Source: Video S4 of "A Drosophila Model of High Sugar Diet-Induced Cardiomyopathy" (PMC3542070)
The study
The authors feed adult Drosophila melanogaster diets with different sugar content and examine heart function, combining diet with genetic changes, including mutations in the stress-activated kinase gene p38A and in insulin signalling. The fly heart is a linear tube. The high-sucrose food contains 1.0 M sucrose; the control low-sucrose food contains 0.15 M.

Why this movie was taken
It is an example recording of the heart of a p38A mutant adult fed the high-sucrose diet for three weeks after eclosion. According to the methods, hearts were exposed by dissection and filmed with a high-speed camera at 100-140 frames per second; heart period, diameters, fractional shortening and rhythm were measured from such movies. It is a single greyscale view with no fluorescent marker described. No clock or scale bar is visible in the frames supplied; the playback speed, scale and heart orientation are not stated. The file has 739 frames, of which only about 309 are distinct, so many are repeats.

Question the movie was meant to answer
How does the heart of a p38A mutant fly beat after three weeks on a high-sucrose diet?

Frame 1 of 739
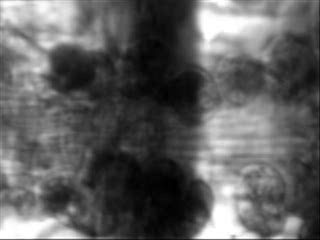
This is the exposed abdominal heart of an adult fly, a muscular tube one cardiomyocyte thick. The tube probably runs left to right, between two rows of large rounded cells that are most likely pericardial nephrocytes, which filter hemolymph. Fine parallel strands lie along this corridor and probably belong to the longitudinal muscle layer beneath the heart; the contractile myofibrils of the cardiomyocytes themselves run mostly around the tube. The broad dark mass crossing it is probably pigmented cuticle or overlying tissue that blocks the light.

In fly hearts generally, the beat is myogenic. Pacemaker depolarisation spreads from cell to cell, calcium enters and is released from internal stores, and actomyosin narrows the lumen. Calcium removal then lets the tube widen and refill with hemolymph through the ostia.

This animal lacks normal p38A, a stress-activated kinase, and has had three weeks of 1.0 M sucrose. Flies have two further p38 genes, p38b and p38c [PMC4177744], so one arm of the stress pathway is disrupted rather than all of it. Chronic high sugar is known to impair insulin signalling and heart function in flies, so the recording tests whether rate, rhythm and wall excursion hold up without p38A.

The tissue here looks structurally intact, with round nephrocytes and continuous strands. One still cannot show whether the heart is contracted, relaxed or paused, and the tube walls are too indistinct to judge its diameter with confidence.

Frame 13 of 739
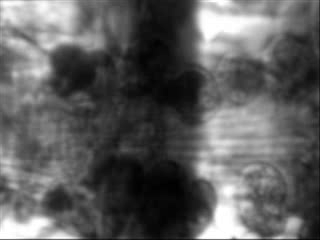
The heart breaks a quiet phase with its first clear movement. The tissue holds still through about frame 11, then by frame 13 the stretch of heart to the left of the dark band has abruptly changed. The lengthwise texture there gives way to a coarser pattern, and the lower nephrocytes beside it are pulled and reshaped, shifting slightly away from the midline. Nephrocytes do not contract. They are tethered to the heart and its suspending fibres, so they probably report movement of the cardiomyocyte wall.

So sudden a step after rest fits a myogenic action potential triggering calcium release and actomyosin shortening. The wall edges are not resolved, though, so rapid relaxation after a held contraction remains possible.

Right of the band, the parallel strands barely move. The wave may not have reached that segment, its excursion may be weaker, or those strands may be longitudinal muscle outside the beating wall. One event cannot reveal rhythm, and repeated frames make its true duration uncertain.

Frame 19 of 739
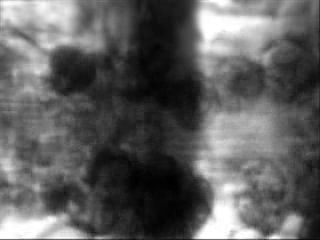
The heart contracts on both sides of the dark band, and the tissue flanking it is drawn in from both rows, so this is a narrowing and not a sideways shift. By frame 15 the upper nephrocytes have been pulled toward the midline and the strands right of the band tilt and bunch. The large lower cells are pulled in too, less far than the upper ones, and are closest to the midline near frame 17. Right of the band the spacing between the two rows shrinks by about an eighth at that point. This matched inward pull favours cardiomyocyte shortening over relaxation. The lower left nephrocyte, which first moved outward at frame 13, has also reversed and been drawn inward.

The right segment follows the left by one to two frames. That fits a wave passing between electrically coupled cells, although passive dragging of tissue could also contribute.

By frame 19 both rows are easing back, probably as calcium is cleared and cross-bridges release. The left upper nephrocyte has nearly returned, but right of the band about half the closing remains. The strands and the rim of the lower right nephrocyte lose definition, probably because the heart moves in depth as well. Recovery is incomplete here, and whether this is slow relaxation or another contraction starting cannot yet be told.

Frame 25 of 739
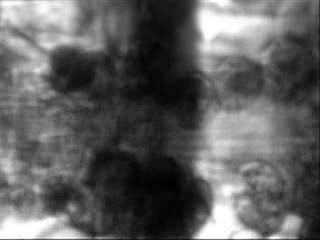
The heart has slowed to a near standstill after its beat, and no second contraction starts in this interval, so the unfinished recovery at frame 19 was the slow tail of relaxation. Both rows of nephrocytes creep outward from the midline, the left segment almost completely. Right of the dark band the rows are still drawn in by about two-fifths of the peak closing, so this segment has not returned to its spacing at frame 1. The rim and granular interior of the lower right nephrocyte become clearer again and some lengthwise texture returns left of the band, probably as the wall settles back in depth, though video compression could sharpen detail in a still scene.

In fly cardiomyocytes generally, potassium currents repolarise the membrane while SERCA returns calcium to the sarcoplasmic reticulum, so the last cross-bridges release gradually. That could leave residual tension in the right segment; slow elastic recoil or a small shift of the tissue would look the same. With the walls unresolved these cannot be separated, and one pause cannot show whether the mutation or sugar has slowed relaxation.

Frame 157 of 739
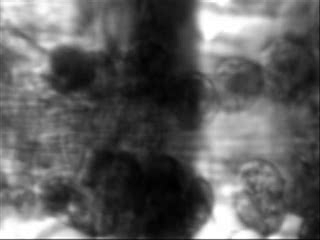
The heart has beaten five more times, near frames 37, 61, 85, 111 and 135, about 24-26 frames apart, so its pacemaker is firing steadily. Each cycle is mostly rest: the left upper nephrocyte is pulled in for only a few frames and then returns almost completely.

The order of contraction has changed. In the beat near 37 the left segment leads, as in the first beat, but near 61, 85 and 135 the right segment is already drawn in while the left has barely begun. Simple drag from one side would not readily swap direction, so the contraction probably starts at different ends of the tube on different beats, with each wave passed between coupled cardiomyocytes.

At the peak near 135 to 137 both rows move toward the midline, the upper ones farther than the lower. This again supports narrowing by calcium-driven shortening, with unequal attachments probably making it lopsided.

Most of the displacement reverses by 139 to 142 on the left. On the right the rows are still closed at 157 by about two-fifths of the peak, more than before that beat. This residual closing rises and falls between beats instead of building steadily. It may reflect leftover tension or uneven recoil, and it cannot be assigned to p38A loss or sugar.

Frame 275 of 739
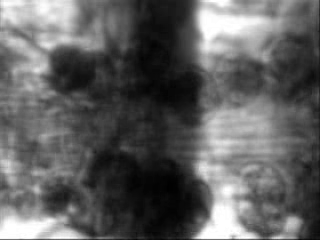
The heart has beaten five more times, near frames 159, 185, 211, 237 and 261, still about 24-26 frames apart, and is at rest at 275. Rhythm is steady, but the resting state of the right segment is not. After the beat near 185 the nephrocyte rows right of the dark band spread apart again to about their spacing at frame 1, and the lengthwise strands become crisp. The rows are partly drawn in again before the beat near 261, then fully apart at 275 with distinct strands. Frame 275 is therefore a more open rest than the one before the beat, not an unfinished recovery. More complete relaxation or more filling of this segment could open it; a change in depth could also sharpen the strands.

The beat near 159 begins on the right, while those from 211 on begin nearly together on the two sides. Near 261 the left upper nephrocyte moves in first and the right-hand strands tilt and sharpen; by 263 both rows right of the band are drawn toward the midline, only weakly. Most of this reverses by 265 to 267, which fits quick cross-bridge release followed by elastic recoil. The wavy strands suggest passive bunching of longitudinal muscle.

The variation in resting spacing and in excursion could come from changing tension or from the dissected preparation, so it cannot be credited to p38A loss or sugar.

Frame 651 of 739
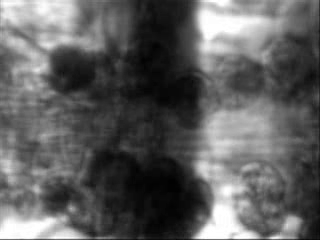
The heart has beaten fifteen more times, from near frame 287 to near 629, without a dropped beat. Intervals run from about 21 to 27 frames, averaging a little over 24, so the pacemaker is fairly regular.

The path of contraction is clearer. Through the beats near 365 to 485 the left segment leads by about one to two frames. In several of these the rows right of the dark band first spread slightly apart and the strands there sharpen, then close in. That brief outward step fits hemolymph being pushed from the contracting left segment into a still relaxed right segment, which is then stretched before it contracts. Passive drag would not readily widen it, so a true conduction delay is now likelier. Near 507 and 555 the order reverses and the right segment leads. Near 629 the left leads again: by 630 the tissue left of the band has coarsened while the right still matches 627, and by 633 the right-hand strands tilt and the nephrocytes shift.

In insects generally the heart can reverse its direction of contraction, as shown in mosquitoes [PMC2944847], so competing pacemaker sites at the two ends probably explain this switching.

Most displacement reverses by 636, and at 651 the right rows remain only slightly drawn in. A small jolt near 523 moves the whole field together, so it is not a beat. Nothing suggests progressive contracture.

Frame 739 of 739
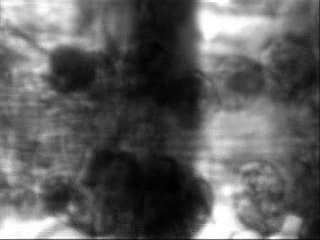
The heart completes four more contractions, near frames 653, 675, 699 and 723, about 22-24 frames apart, and ends the movie in late relaxation. The direction switches once more: near 675 the right segment leads, while near 653, 699 and 723 the left does. In the last beat the left upper nephrocyte is already fully drawn in at 723, when the nephrocytes right of the dark band have hardly moved and the strands there have just become wavy; by 725 both rows on the right are pulled toward the midline. This lag supports a wave passing between coupled cardiomyocytes, and the switch near 675 suggests that more than one site can start the beat.

Most displacement reverses by 727, then settling slows through 739. The rows right of the band, nearly fully apart before this beat, are still partly drawn in at the end and the strands are softer. This fits brief actomyosin shortening, quick cross-bridge release and a slow, variable final recovery in this segment.

This mutant heart contracts and relaxes repeatedly without sustained contracture. The unresolved walls leave pumping strength unmeasured, and one animal cannot show an effect of p38A loss or of diet.

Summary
The fly heart is a myogenic tube. In fly hearts generally, pacemaker depolarisation spreads between cardiomyocytes, calcium drives actomyosin shortening, and calcium removal and elastic attachments restore the resting shape. The tube wall is unresolved here, so the beat is read from displaced pericardial nephrocytes and muscle strands.

The heart beats 30 times, from near frame 13 to near 723, with no dropped beat or extended pause. The mean interval is about 24.5 frames, with a range of about 21 to 27; it shortens from about 25 frames in the first half to just under 24 in the second and becomes slightly less even. At each beat both rows of nephrocytes are drawn toward the midline, the upper row farther than the lower, so the heart narrows. On the left the tissue is displaced by more than half its peak for only about four frames and rests for most of the cycle. The contraction does not always begin on the same side: the left segment leads in most beats with a clear lag, but the right leads in at least six, including those near 61, 159, 507, 555 and 675. The left segment returns almost fully each time, while the right segment stays drawn in by a varying amount, with no sustained or growing contracture.

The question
The movie answers this partly. This p38A mutant heart, after three weeks on high sucrose, beats repeatedly and nearly evenly, with brief contractions and longer rests. Arrest and gross arrhythmia are absent; an irregularity of a frame or two could be missed. The steady rate hides a switching direction of contraction. The true rate cannot be given because playback speed is unknown. Companion movies of a wild-type heart on low sucrose and one on high sucrose for three weeks show mean intervals of about 11 and 14 file frames over nearly the same file length. If filming and playback match, this heart beats more slowly than both, but that match is not stated and each condition is a single animal. Diameters and fractional shortening cannot be judged because the walls are not visible. The movie alone does not show whether sugar or p38A loss altered the beat.

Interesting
1. The contraction switches direction. Left-led runs (365-485) are followed by right-led beats (507, 555, 675). In several left-led beats the right rows first spread apart and then close, as expected if hemolymph from the contracting left fills a still relaxed right segment. I am fairly confident of the order and less so of its cause, which is probably competing pacemaker sites at the two ends. Heartbeat reversal is known in mosquitoes [PMC2944847]. Calcium imaging along the whole tube at full frame rate, in mutant and control, would test this.

2. The right segment closes farthest in the clearest right-led beats, about a third more than in left-led ones measured from its most open rest. Contracting first, before hemolymph arrives from its neighbour, might let it empty further. Confidence is low, because the nephrocytes stand in for the wall and the peak may fall between frames. A labelled wall would settle it.

3. The resting state of the right segment varies. Its rows rest drawn in before the beats near 85, 111, 159 and 185, are widest between about 191 and 365 apart from a partly closed rest before 261, and are partly closed afterwards; the strands are crisp when it is open and soft when it is not. Residual tension, filling or depth could each do this. I am fairly confident of the motion but not of its cause. Imaging wall and calcium together would separate them. A slight darkening at the left nephrocyte edge, about frames 293-312, is under one pixel of movement and may be compression.

